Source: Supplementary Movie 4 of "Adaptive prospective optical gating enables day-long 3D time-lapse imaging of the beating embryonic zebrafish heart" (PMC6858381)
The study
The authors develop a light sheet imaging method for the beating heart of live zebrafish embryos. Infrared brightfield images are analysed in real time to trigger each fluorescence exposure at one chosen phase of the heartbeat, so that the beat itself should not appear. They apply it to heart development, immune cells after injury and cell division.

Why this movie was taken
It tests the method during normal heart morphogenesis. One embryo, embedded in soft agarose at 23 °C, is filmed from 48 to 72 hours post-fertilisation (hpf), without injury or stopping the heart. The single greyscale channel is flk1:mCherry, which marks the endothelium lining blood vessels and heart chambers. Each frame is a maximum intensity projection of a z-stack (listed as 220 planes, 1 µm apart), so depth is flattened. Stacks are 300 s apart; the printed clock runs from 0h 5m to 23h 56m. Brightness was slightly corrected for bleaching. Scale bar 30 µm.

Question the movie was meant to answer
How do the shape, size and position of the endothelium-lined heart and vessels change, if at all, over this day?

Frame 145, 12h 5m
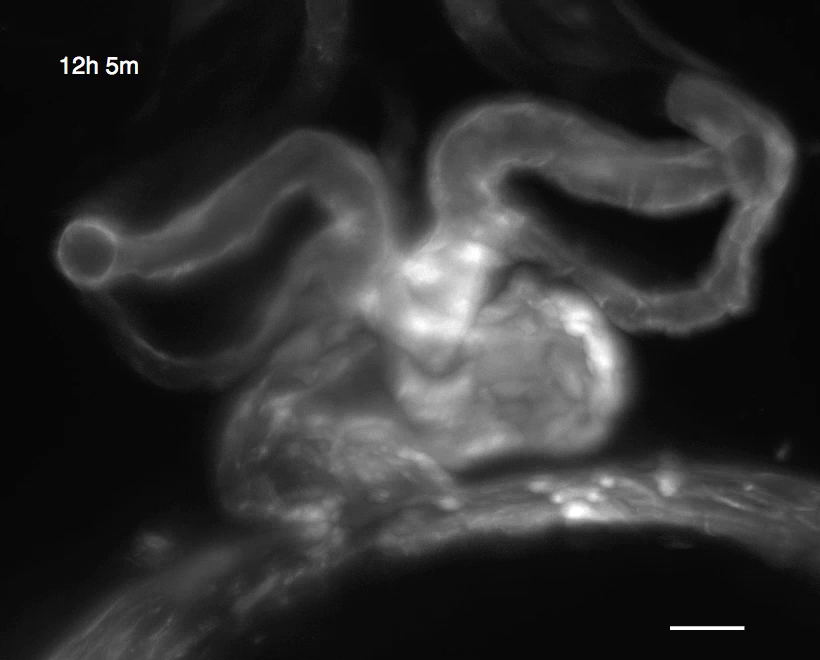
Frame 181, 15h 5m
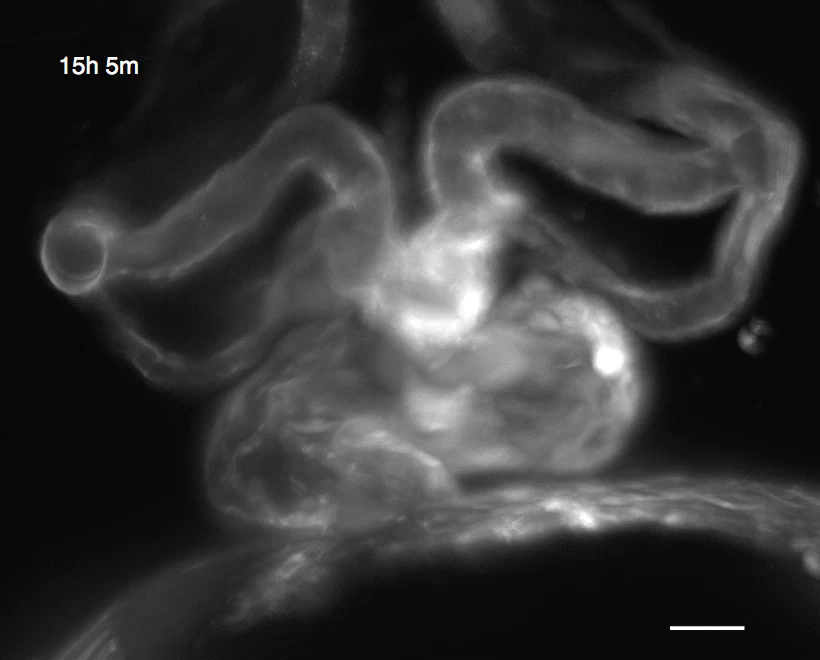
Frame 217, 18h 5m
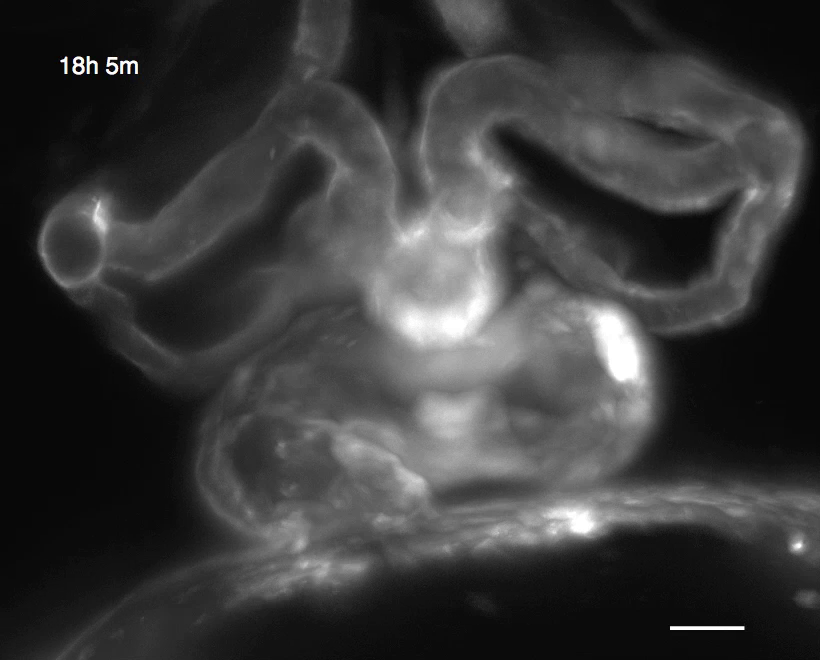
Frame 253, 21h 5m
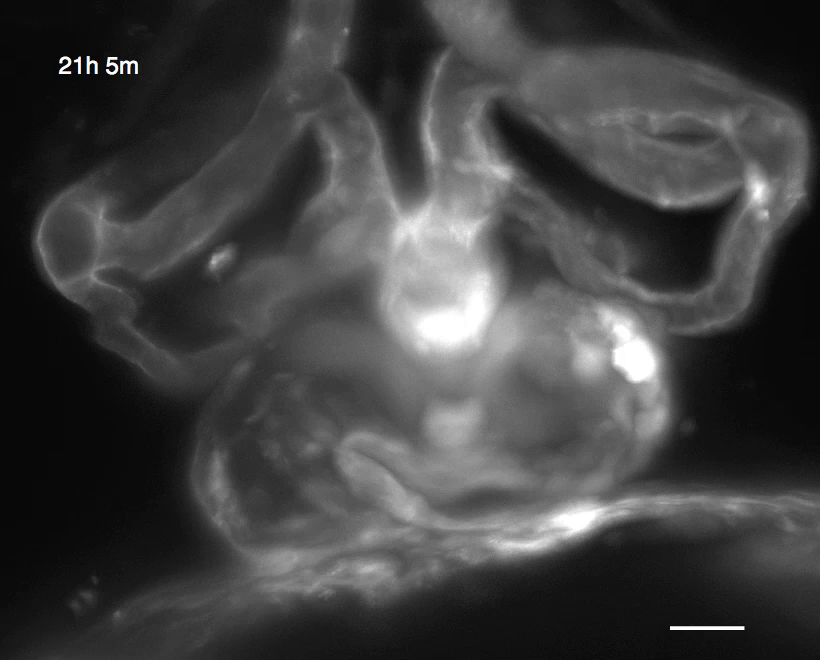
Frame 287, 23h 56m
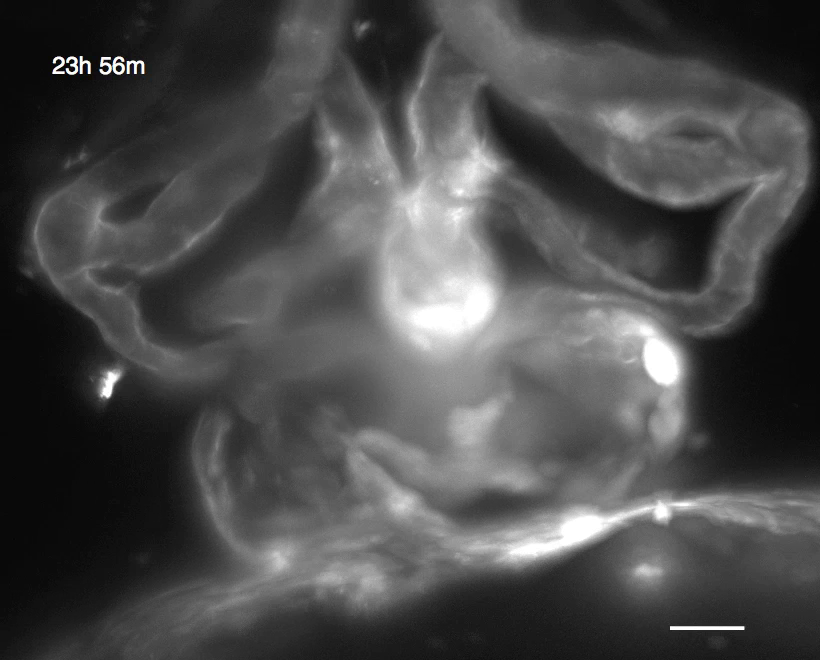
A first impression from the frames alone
Marker-rich body arrives within one interval and holds its place for over eleven hours while others gather beside it. Seen: a compact, very bright body is absent at 12h 30m and complete at 12h 35m. It shifts about 9 µm, then stays as dimmer cell-sized bodies join, separate and regroup beside it up to 23h 56m. Known: blood stem and progenitor cells settle on zebrafish endocardium from about 56 hpf, mostly on this curvature (PMC11366026). Inference: a circulating endothelium-derived cell attached and the site kept recruiting others. Alternatives are a macrophage carrying engulfed mCherry, dying endocardium, or endocardial cells bunching.

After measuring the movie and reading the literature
Bright cells suddenly lodge on heart wall
In a day-long film of one zebrafish embryo, a very bright cell-sized body appears at the ventricle's outer wall within five minutes, shifts about for half an hour and then moves with the wall, and a second appears beside it four hours later, as if cells from the blood were sticking to the heart lining.

The embryonic zebrafish ventricle is known to hold round blood-forming cells, mostly on its outer curve near the outflow. This film appears to catch cells taking up that position, but the tests that would prove it (depth, cell type, other embryos) could not be run.

What is seen comes from one embryo. At 12h 30m (about 60.5 hpf) the outer curve carries its ordinary uneven bright rim. Five minutes later a saturated, two-lobed body of about 11 by 19 µm lies there. The local step is 60.8 grey levels against an SD of 8.3 and an earlier maximum of 23.7. Reference areas and registration hardly change, and no frame is repeated. The body ranges over about 15 µm for half an hour, moves 9 µm in one interval, then settles. In the next 44 frames it stays 13.5 +/- 1.15 µm inside the silhouette with a compact outline. The bright site is occupied in 137 of 137 frames and rides outward with the growing wall.

A second body starts abruptly at 16h 45m, 15-20 µm away; that zone is bright in 85 of 87 later frames. The first body does not shrink then, which speaks against a split. After about 18 h bodies merge and part, so the first cell's identity is not secure to the end.

Some measurements go against a simple story. Three earlier bright episodes at this wall were transient, small bright components occur in 54 of 91 earlier frames, and the first body loses thresholded area as it settles. No approach through the lumen is seen.

The best reading is lodgement of blood-lineage cells on the luminal endocardium (about 0.6). Place, age, roundness and persistence match PMC11366026, where 66.5% of marked cells sit on this curve, many come from the aorta, and adhesion needs Itga4-Vcam1. Bright mobile cells over the yolk offer a supply. A macrophage or a local endocardial cell remains possible. Recruitment by the first cell is not shown; a sticky patch would look the same.

The source paper prints the body in Fig 3a without labelling it, and the passages and supplements searched do not discuss it. PMC11366026 leaves capture versus proliferation open, and its live series starts at 72 hpf and shows marker onset. Seven searches found no printed record of arrival. What is new is a time course of two apparent arrivals. The unprojected stacks would settle position; blood-progenitor and macrophage reporters would settle identity.

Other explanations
1. Macrophage carrying mCherry, in the lumen or on the heart surface: 0.18. For: motile irregular bright cells occur outside the heart; early wandering; depth unknown. Against: compact outline (solidity median 0.96, 41/44 frames at 0.9 or above). Macrophages in Movie 6 are often branched, but those hearts are injured and older, and a resting macrophage can be round.
2. Local endocardial cell bulging, budding, bunching or dying: 0.15. For: dim and transient bright patches at the wall before 151; PMC11366026 reports endocardial cells of the ventricle switching on cd41. Against: saturated from its first frame with nothing of like brightness at frame 150, then 15 µm of wandering. A dying cell would be expected to fragment and fade (established knowledge); the site stays bright in 137/137 frames.
3. Gating, focus or display artefact: under 0.03.
4. Second body made by division of the first: unlikely. It starts 15-20 µm away and the first does not shrink (553 to 572 px); saturation limits this test. Later bodies are not separable from division.
5. Platelet or red-cell lineage rather than stem/progenitor: within the 0.6, not separable here.

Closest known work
PMC11366026 (opened, text only). Same: rounded blood-forming cells stably attached to the luminal endocardium of the outer curvature near the outflow, rising from 56 hpf, many from the dorsal aorta, dependent on Itga4-Vcam1. Different: fixed-age counts and photoconversion; its live light-sheet series starts at 72 hpf, every 30 min for 7 h, and shows endocardial cells switching on cd41, not arrival. It leaves open whether numbers grow by proliferation or capture. Left as new: the time course of apparent arrival, wandering and holding at 60.5 hpf in one embryo, without cell identity.
Not opened, seen in search results only: PMC10480477 (macrophages from endocardium); PMC9524573 (macrophages meeting nascent blood stem cells). Tamplin et al. 2015 (stem cell arrival in a perivascular niche) is known only as a citation in PMC11366026.

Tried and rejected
Gain change, drift, repeated or spliced frames: excluded. Silhouette bulge as a test for an outside position: none clear in profile, but front and back are not excluded. Movie 5 as a depth test: too smooth to decide. Automatic counts of abrupt brightening: mostly jitter of bodies already present and brief flashes such as frame 56. Earlier wall bodies as precedents: three found, all transient. Split of the first body as source of the second: no fall in area. Movie 6 as macrophage comparison: weak. Brightness after arrival: saturated, not interpreted.

